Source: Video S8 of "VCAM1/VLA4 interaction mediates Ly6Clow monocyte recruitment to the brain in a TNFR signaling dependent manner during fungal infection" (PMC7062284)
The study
The authors infect mice through the tail vein with the yeast Cryptococcus neoformans, which can cause brain infection, and film monocytes in brain vessels of living, anaesthetised mice through a small opening in the skull (intravital microscopy). They test which adhesion molecules and signals affect these cells.

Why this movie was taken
It belongs to the part testing tumour necrosis factor receptor (TNFR) signalling. The mouse is a TNFR knockout (TNFR-/-), 24 h after infection with 20 million yeast cells. Monocytes were labelled by intravenous injection of 2 µg Alexa Fluor 647 anti-CX3CR1 antibody 5 min before imaging. One greyscale panel; the caption names the vessel as a brain postcapillary venule. The paper does not mention a separate vessel dye for this movie. The methods give a 40x water immersion lens, 1 frame per second, and typical venules 30–70 µm wide; no clock or scale bar is visible, and whether all recorded frames were kept is not stated.

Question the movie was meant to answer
How many CX3CR1-labelled cells are in the brain venule of an infected mouse lacking TNFR, and how do they behave there?

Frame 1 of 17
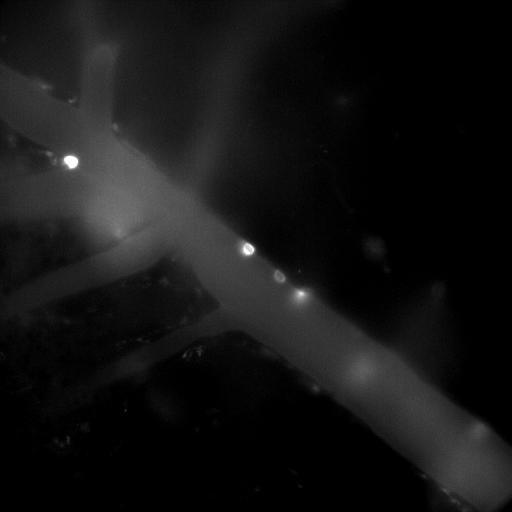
This is a brain postcapillary venule draining several smaller side branches, the type of vessel where leukocytes usually leave the fast central stream and engage the endothelium. Monocytes carrying CX3CR1, known to be most abundant on the patrolling Ly6C-low subset, can be caught by endothelial adhesion molecules, then roll, arrest or crawl along the wall. In other inflamed vessels, TNF acting through its receptors raises endothelial selectins, VCAM-1 and ICAM-1. This mouse lacks TNFR, so the movie asks how many monocytes still associate with the venule 24 h after Cryptococcus infection, and whether they hold on. The yeast are unlabelled and cannot be located here.

At this moment the venule holds few labelled cells. Three lie in a row along one wall of the main trunk, two of them with rim-like staining, as expected for antibody bound to a surface receptor. A very bright cell sits at the margin upstream or downstream near a branch, and fainter, blurred signals within the trunk are probably cells above or below the focal plane. The lumen glows evenly, probably from unbound antibody still in plasma, and its sharp edges suggest no gross leak. Position at the wall hints at adhesion, but one frame cannot separate arrested, crawling and rolling cells.

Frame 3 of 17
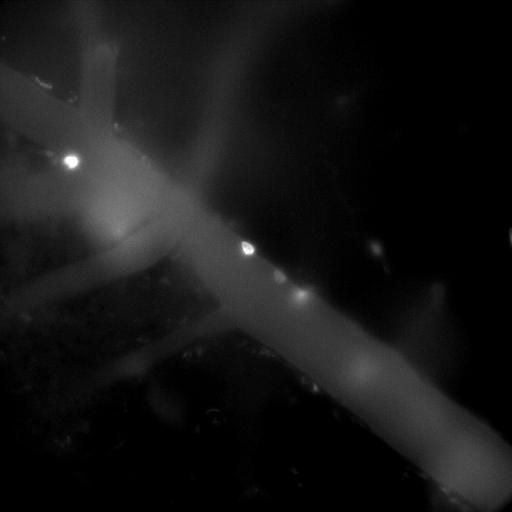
The wall-associated monocytes are holding on. The three in a row along the trunk and the very bright one near the branch keep their places across these frames, whereas rolling cells would probably have been carried along by the flow. They are therefore either firmly arrested or crawling too slowly to show yet, so some monocytes can still adhere without TNFR signalling. In other vessels, integrins binding endothelial ligands such as ICAM-1 or VCAM-1 provide this kind of hold, and their basal levels may suffice here.

A fainter cell at the far end of the same wall is gone by the second frame, while its neighbours remain equally sharp, so it probably rolled off, detached or was only passing.

The first cell of the row turns from round to more pointed, perhaps as it spreads or polarises. However, focus also shifts by the third frame, which probably explains why the middle cell loses its rim and makes the shape change uncertain.

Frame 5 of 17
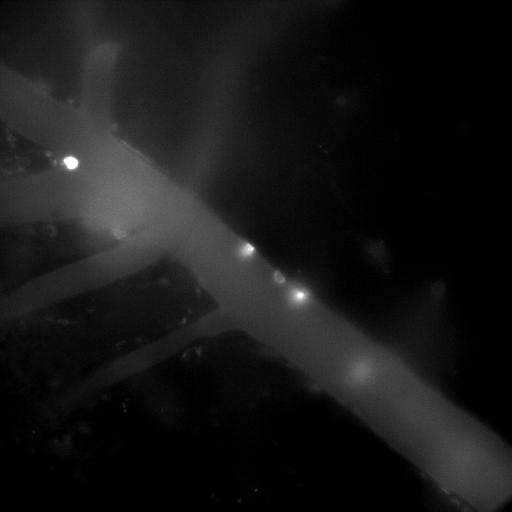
The adherent monocytes keep their grip. The three along the trunk wall and the very bright one near the branch stay at the same sites, so they are still better explained by firm arrest than by rolling, though very slow crawling is possible. The blurred signal farther along the trunk also stays put and becomes slightly more compact. It is therefore probably a monocyte held on the roof or floor of the venule, which adds to the adherent count without TNFR.

The focal plane moves through the vessel, sharpening several side branches, so changes in brightness or outline are not safe signs of activation. The middle cell regains its rim, while the first looks rounder, then blurs with a bright spot at the wall, which weakens my earlier suggestion that it was spreading or polarising. A mottled patch sharpens at a branch corner. It lacks the rim of the monocytes and was already faintly there, so it may be granular material at the wall rather than a cell, and it is not a new arrival. No labelled cell can be seen crossing the endothelium.

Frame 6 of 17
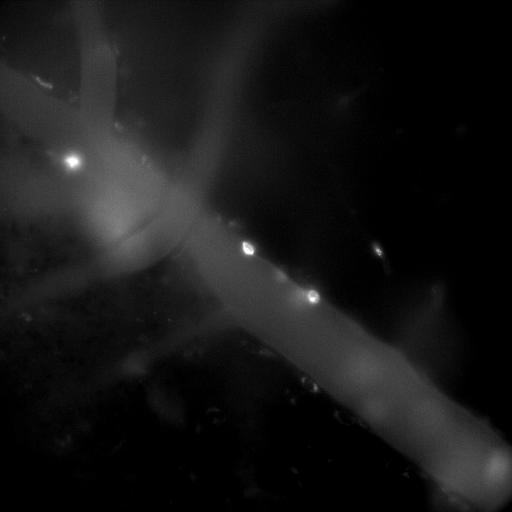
Monocytes are on the move in the venule while most of their neighbours hold without TNFR signalling. A rimmed cell now sits about one cell diameter farther along the wall than the third site, where the endothelium was bare in frame 3 at a broadly similar depth. It has therefore either slid along from the third site or just been delivered by the blood; a refocus onto a cell already there is unlikely. A dim glow persists at the old spot, so a second monocyte probably remains there.

A second cell appears at the far end of the trunk, bright though blurred, where nothing was visible in frame 3. It is probably a new arrival, though one frame cannot show whether it has stopped. Another faint signal comes up near the opposite wall.

The very bright cell near the branch and the first cell of the row stay put, and the first regains a crisp membrane rim, so its earlier blur came from depth rather than detachment. The middle cell remains as a faint smudge at its site.

The blurred cell in the trunk spreads into faint haze, which fits a change of focal depth. Outside the trunk, an already faint elongated cell sharpens in place, possibly lodged in a capillary; it shows no emigration.

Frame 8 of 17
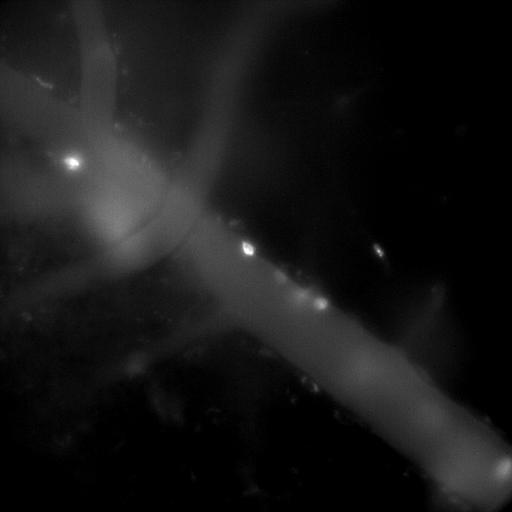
Two monocytes now move slowly along the endothelium while their neighbours stay arrested, so without TNFR signalling this venule shows both firm adhesion and mobile contact. The rimmed cell beyond the third site advances in two steps of nearly half a cell diameter each, while the first cell of the row does not shift. The newly arrived far-end cell drifts the same way, toward the edge of view. That shared direction, away from the branches, is probably downstream and suggests slow rolling on short-lived bonds. Patrolling monocytes in other small vessels crawl at roughly 9–17 µm per minute [PMC5742122]. Half a cell diameter per frame would exceed that at one second per frame, and probably still at the five seconds per frame shown by the clocks of this study's sister movies.

The glow at the third site stays behind, which fits a second monocyte held there.

A third mobile cell appears briefly near the opposite wall. It shifts most of a cell diameter in the same direction between frames 6 and 7 as it sharpens, and is gone in frame 8 although the focus has hardly changed. It probably made a short rolling contact and was released into the flow. The very bright cell holds, and no emigration is visible.

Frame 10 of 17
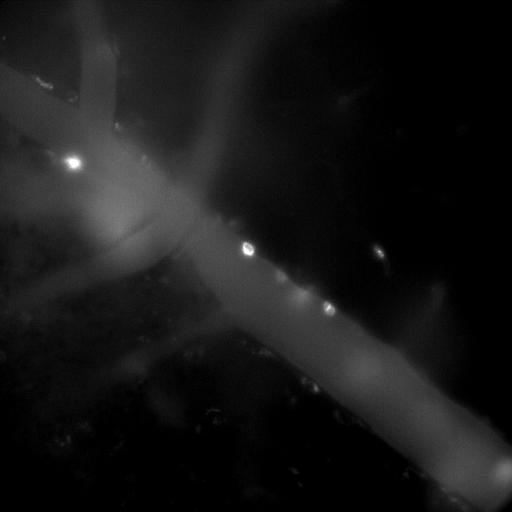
The mobile monocyte beyond the third site stops abruptly. It makes its longest step yet, about two thirds of a cell diameter along the endothelium, by frame 9, then almost stalls by frame 10, while the glow behind it remains, further supporting a second cell left there. A sudden halt straight after its fastest step suggests that new adhesive bonds have outlasted the drag of flow, rather than a gradual braking. It fits jerky slow rolling, a transition toward arrest, or crawling; one near-still interval cannot decide among them. Its uneven rim sharpens with focus, so it does not show receptor clustering.

The far-end cell now barely shifts, which weakens my earlier suggestion that both cells were drifting downstream together. The first cell of the row, the middle cell and the very bright one hold, so firm adhesion without TNFR still dominates among the visible cells.

A faint rounded signal deep in the trunk, already hinted at in the same place, becomes clearer in frame 9 and is then lost as focus changes. It is probably a cell held on the roof or floor, and detachment cannot be inferred. No emigration is visible.

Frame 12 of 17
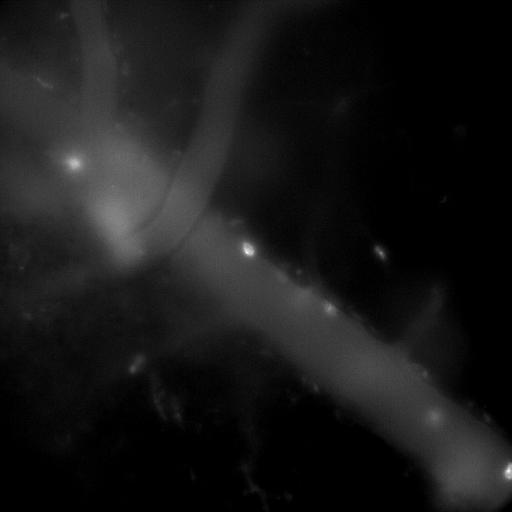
The mobile monocyte beyond the third site has now stopped. It stays in place through both intervals, extending the earlier stall and making continuous rolling less likely. Its bonds with the endothelium are probably now strong enough to resist flow, perhaps because integrins have engaged, although a long pause in crawling would look the same here. The first cell of the row and the very bright one also hold, so stable adhesion without TNFR remains the main behaviour.

The far-end signal sharpens close to where it was, cut by the edge of view, so it is probably another adherent monocyte, creeping downstream at most.

A large change of focal depth in the last interval brings a different tributary into view and dims the middle cell and the glow beside it. The blurred trunk signal disappears while a compact one appears farther along, at the site of the faint rounded signal seen in frame 9. These are therefore two stationary cells at different depths, probably one on the roof and one on the floor of the venule, and not one cell carried along. An elongated signal outside the trunk likewise cannot be counted as emigration.

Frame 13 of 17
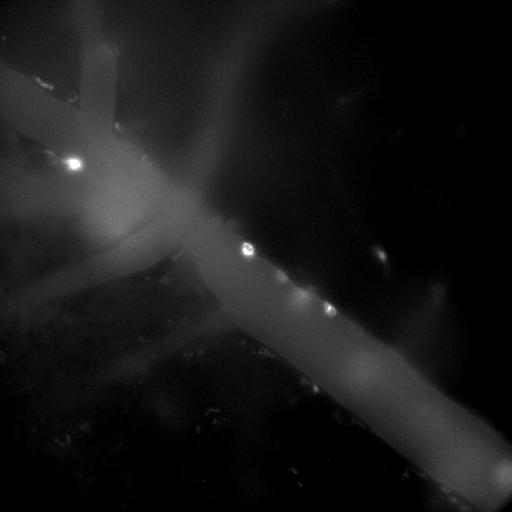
The formerly mobile monocyte beyond the third site stays arrested. It keeps its place and regains a crisp rim as focus returns to the vessel's mid-plane, so its pause has now lasted several intervals. This favours firm adhesion after a short phase of slow movement, although a crawling cell at rest remains possible. The first cell of the row, the middle cell, the glow beside it and the very bright cell all reappear at their old sites, so their dimming came from depth and their hold does not visibly need TNFR.

The compact signal farther along the trunk drops out of focus, while the broad haze returns nearer the row, as expected for two cells held at different depths. The far-end cell blurs in place.

Small irregular specks sharpen just outside the walls. They are smaller than the monocytes and probably autofluorescent perivascular material, so they do not count as emigration.

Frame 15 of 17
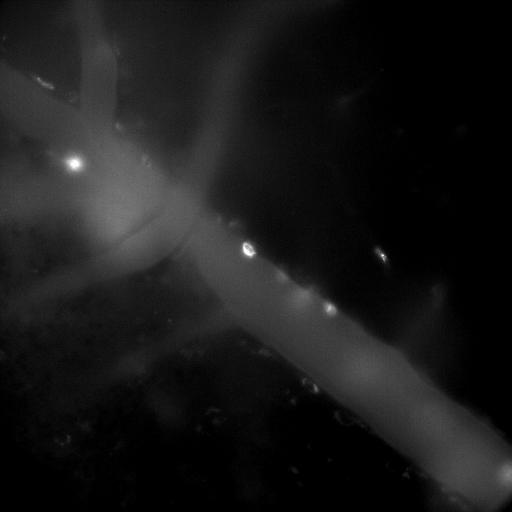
The venule has settled into a stable state: every labelled monocyte that can be followed keeps its site, and no new cell visibly arrives, rolls past or leaves. The formerly mobile monocyte beyond the third site still does not advance, which extends its arrest. Its rim softens while other structures sharpen, so that loss reflects depth rather than a change in adhesion.

The first cell of the row may be starting to probe the endothelium. A small pointed process, roughly a quarter of a cell diameter long, appears at its downstream end against the wall by frame 15. The cell also showed an oval rim at similar depths in frames 6–9, so the oval shape itself is a matter of focus, but it had no such process then. The process is probably a small membrane extension, as an adherent cell makes when it spreads or prepares to crawl, though a slightly different optical slice could contribute. The cell body does not crawl.

The elongated cell outside the trunk sharpens without moving. Antibody injected only minutes before imaging should mainly reach blood-exposed cells, so this is more likely a cell lodged in a capillary than one that has emigrated. The trunk haze fades in place, again probably with focus.

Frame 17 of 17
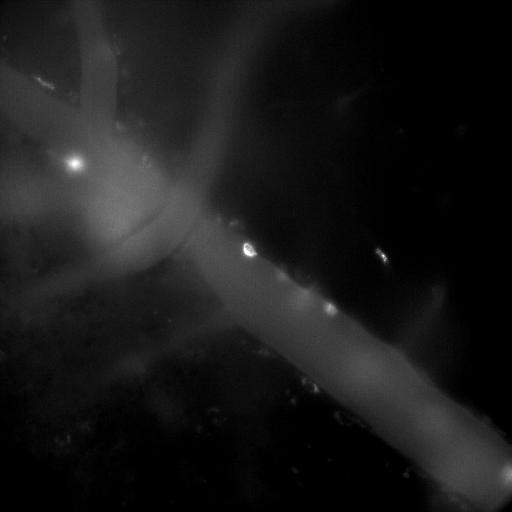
The venule ends with its few monocytes still held. The first cell of the row, the middle cell, the formerly mobile cell and its neighbouring glow, the very bright cell and the far-end cell all keep their sites, and nothing visibly arrives, rolls past or emigrates. The first cell keeps the small process at its downstream end in both frames, so it is more than a one-frame flicker, but the body behind it has not advanced. The dark seams where a tributary meets the trunk persist; they are probably overlapping vessel walls rather than cells.

Overall, six labelled cells and probably two more blurred ones above or below focus associate with this venule. Most stayed put, one moved slowly before stopping, and the far-end cell arrived during the movie. Adhesion without TNFR is therefore possible, probably through ligands the endothelium makes by other routes. The study's wild-type movie with the same antibody shows many more labelled cells along its vessel, which fits reduced recruitment here, but it is one vessel against one. How firm the hold is depends on timing: at one frame per second this covers about 16 seconds, but at the roughly five seconds per frame of the sister movies it would be about 80 seconds. That would exceed the 30 seconds used elsewhere to score adhesion in brain vessels [PMC8981853]. Slow crawling remains possible.

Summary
In brain postcapillary venules, monocytes leave the bloodstream by bonding to endothelial adhesion molecules, then roll, arrest or crawl. TNFR signalling is known to raise several of these molecules in other inflamed vessels. Without it, this infected venule still held a few CX3CR1-labelled cells. The movie has no clock: one frame per second gives 16 s, but sister movies in this study (S4, S5 and S7) carry clocks of about 5 s per frame, which would give about 80 s.

At the start, three cells lined one wall and a very bright one sat near a branch. A faint far-end signal was lost by frame 2. Through frame 5 the others kept their sites. By frame 6 a cell had appeared about one diameter beyond the third site, leaving a glow that was probably a second cell, and another had arrived at the far end. The first advanced about another one and a half diameters by frame 9, then stopped abruptly and barely moved through frame 17. The far-end cell drifted the same way before slowing. A third cell moved briefly near the opposite wall in frames 6 and 7 and was gone by frame 8. The first and middle cells held throughout, and by frame 15 the first showed a small process at its downstream end. Focus changes explain most other fading and reappearance. No emigration was visible.

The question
The movie answers partly. About eight labelled cells associate with the visible venule, counting the probable neighbour left as a glow and two out-of-focus trunk signals. Most are stationary (frames 1, 5, 10, 13 and 17). One moves slowly in frames 6–9, then stays put through 17; one arrives at the far end by frame 6. None visibly crosses the endothelium.

So adhesion can occur without TNFR. The study's wild-type movie (S5), with the same antibody, shows about forty bright spots against about nine here, or roughly twice as many per area of vessel. That direction fits reduced recruitment without TNFR. It is one vessel each, however, and the vessels differ in size and focus, so this movie alone cannot establish the effect. The counts are approximate and include some specks. Stationary cells would meet a 30 s adhesion criterion [PMC8981853] only if frames are about 5 s apart, and fast free-flowing cells would be missed.

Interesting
1. The clearest adherent cells gather on one stretch of wall, while near the opposite wall only one brief, moving contact is seen (frames 6–7). The endothelium there may have more ligand or lower shear, or trapped yeast nearby may activate it. Confidence is low with so few cells. Labelled yeast, VCAM-1/ICAM-1 staining and flow mapping in many venules would test it.

2. The mobile cell stops just after its longest step (frames 8–10), beyond its probable neighbour. This could be a transition from slow rolling to integrin-mediated arrest. Confidence that it moved and stopped is high, but whether it came off the third site or from the blood is unknown, because it first shows after the refocus at frame 6. Longer, faster volumetric imaging with acute blockade of α4 or β2 integrins would test the mechanism.

3. Labelling differs greatly: the very bright cell looks filled, while the middle cell has only a thin rim (frame 1). The bright cell saturates the detector, so its filled look may hide a rim. The brightness difference could reflect CX3CR1 level, monocyte subset, antibody uptake or a dying cell; focus may contribute, and the cause is uncertain. Co-staining for Ly6C, CD115, NK-cell markers and viability, with an isotype control, would separate these possibilities.

